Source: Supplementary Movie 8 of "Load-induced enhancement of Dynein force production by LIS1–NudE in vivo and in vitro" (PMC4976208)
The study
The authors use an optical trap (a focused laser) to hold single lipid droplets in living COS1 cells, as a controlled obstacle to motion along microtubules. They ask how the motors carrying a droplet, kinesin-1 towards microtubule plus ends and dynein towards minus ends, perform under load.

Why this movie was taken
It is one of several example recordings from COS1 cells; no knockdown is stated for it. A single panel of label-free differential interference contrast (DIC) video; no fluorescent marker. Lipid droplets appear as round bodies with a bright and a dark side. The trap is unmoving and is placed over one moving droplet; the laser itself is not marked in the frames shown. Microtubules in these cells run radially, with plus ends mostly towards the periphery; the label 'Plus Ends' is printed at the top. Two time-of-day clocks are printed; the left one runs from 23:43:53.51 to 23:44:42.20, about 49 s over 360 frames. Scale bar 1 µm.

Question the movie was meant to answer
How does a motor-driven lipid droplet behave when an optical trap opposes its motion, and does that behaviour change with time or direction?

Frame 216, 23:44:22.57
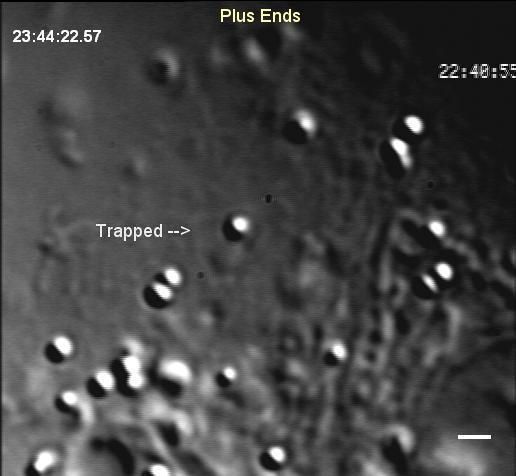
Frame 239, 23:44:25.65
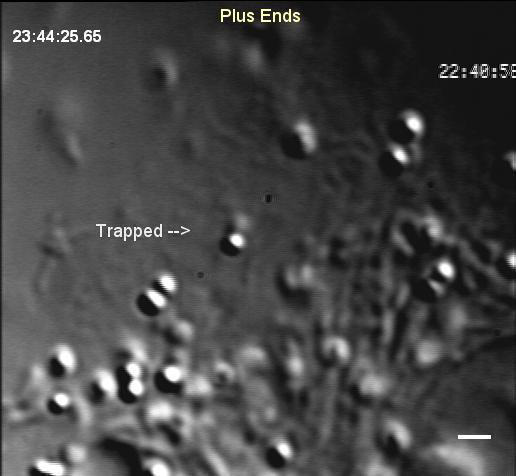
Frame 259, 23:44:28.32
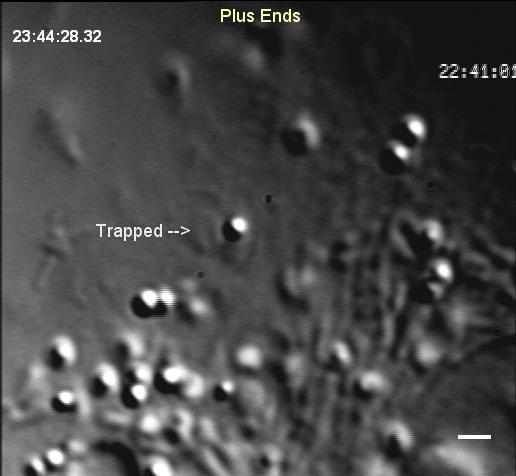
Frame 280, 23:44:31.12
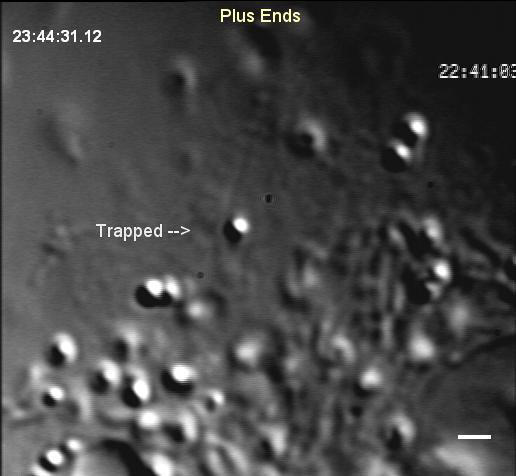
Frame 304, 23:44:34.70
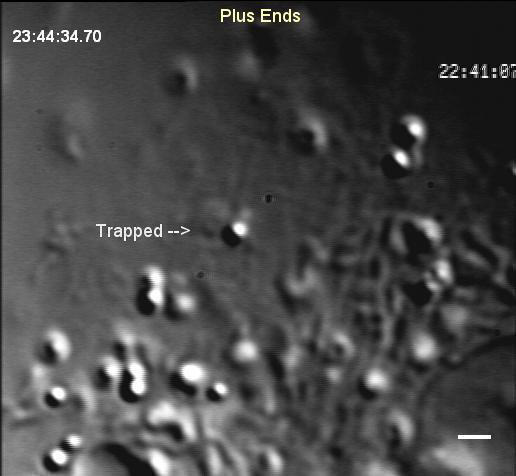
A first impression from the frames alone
The focal plane appears to shift just before the first large excursion, which could have changed the load. Seen: between about frames 206 and 236 many untrapped droplets blur or change appearance, new round bodies appear, the filament-like threads look different, and the nuclear edge becomes clearer, while the trapped droplet stays fairly sharp. The 0.5 µm pull starts in the same window and the escape follows in the new focal state. Established: if imaging and trapping share an objective, refocusing also moves the trap in depth. Inference: the droplet may have been carried in depth with the trap, altering axial load, track geometry or effective lateral stiffness. The larger excursions would then partly reflect changed loading rather than motor adaptation. The small tug came before the shift, so this cannot explain everything.

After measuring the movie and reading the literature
Focus jump and stowaway precede droplet's strong pull
In one example movie most of the untrapped droplets blur within about two seconds while the laser-held droplet stays sharp and then makes its first big pull within about a second, but whether the focus change altered the load is untested, and a faint second body appears to share the trap.

The movie shows a lipid droplet that, held by a laser trap, pulls toward the cell centre and finally escapes. The first reader suspected a change of focus just before the strong pull.

No focus log, force trace or deliberate focus step is available, so what moved and whether load changed cannot be tested here. What is seen is clear: 10 of 11 untrapped droplets or groups lost sharpness, two of them already fading, with half-loss at frames 212-227; one group did not change. Automated linking gives its deepest dip at frame 215 (14 tracks). New round bodies and the nuclear edge appeared. The single trapped droplet became sharper, after a blurred spell of its own. I infer that the cell moved in depth relative to the trap. The supplement describes a focus lock on a piezo z-stage said to have eliminated slow drift; no jump is mentioned in what I read.

The first large pull began at frame 228, within about a second, and reached 0.49 µm. Against a causal link, a 0.12 µm tug came earlier, at frames 169-171, and the escape began near frame 303, about ten seconds later, without a second jump. In Movie 7, the one well-tracked comparison, a droplet escaped with no comparable shift. None of five other movies shows a clear jump before a pull, but two are weak tests, one cannot be tested and one was judged mainly by eye.

Some measurements go against dismissing the effect. Several droplets kept blurring slowly after the jump, so the escape did not happen in perfectly steady focus. Frame-to-frame jitter was unchanged at 252-275 but rose at 276-301, just before escape, partly through a small displacement. A lasting change in load is therefore unlikely in my judgement, not excluded.

A second complication is visible. Both times the droplet moved well away, a dim shaded body remained at the trap centre, and the fringe around the droplet had been growing since about frame 55 and vanished on escape. This suggests a second object in the trap, though droplet defocus, a membrane strand or a reflection could contribute. The Methods say double trapping was common and such droplets were excluded; whether this recording was analysed is unknown.

Conclusion: a real, technical event in one movie. The droplet's changed depth relative to its neighbours is well supported; altered load is untested; refocus as an explanation of adaptation is not supported. The paper's population statistics and purified-droplet experiments are not challenged. Only Fig. 1 was viewed as an image.

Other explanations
(1) Double trapping: a second body shares the trap and alters the load. For: dim body at trap centre on both occasions (2 of 2) when the droplet is well away; fringe grew from frame 55 and vanished on escape. Against: entry time unresolved, droplet defocus can also give a fringe; identity and depth unknown. Presence of a second body about 75%; that it eased a pull or the escape about 30%, untested.
(2) Motor adaptation as the authors claim, focus shift coincidental: about 50% as main cause of tug, larger pull, escape. One droplet with three events cannot separate it from chance.
(3) Local cell deformation instead of refocus: about 10-15%; field-wide timing argues against, the unblurred left pair and continuing blur argue for some contribution.
(4) Laser reflection or a membrane strand instead of a second body: about 15-20%. Blob has DIC shading and becomes elongated at 350-360. Other movies are ambiguous: Movie 7 keeps a dark shape near the trap site and Movie 9 shows extra bodies during escape.
(5) Deliberate refocus after the droplet's own blur at 175-205: about 40% as reason for the shift; no log.

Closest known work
PMC4976208 (source; opened): nearest. Same assay; states focus lock and common double trapping in general. Left as new: a measured focus jump and an apparent second body in this one example movie. PMC6335402 (same lab, 2019; opened, keyword passages): same assay and double-trapping sentence; no account of refocusing as a confound in the passages returned. PMC5954897 (phagosomes; not opened, abstract opening only): force of motors on phagosomes in vitro. PMC5825067 (axial tweezers; not opened, abstract opening only): optics change trap strength and location. That axial position affects trap loading is established knowledge.

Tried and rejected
Counting sharp objects rejected: printed letters count as sharp, giving false drops at about frame 314 here and 167 in Movie 7 when labels change; replaced by label-masked tracks, but the Movie 6 run lacked a label mask. Global contrast fell only about 17 to 15. Bright-lobe peaks are saturated at 255. My first wording, 'stable focus' until escape and unchanged jitter, is withdrawn: droplets keep blurring and jitter rises at 276-301. Video jitter is a crude stiffness proxy and blind to axial load. Chance of the coincidence in time was not formally tested.

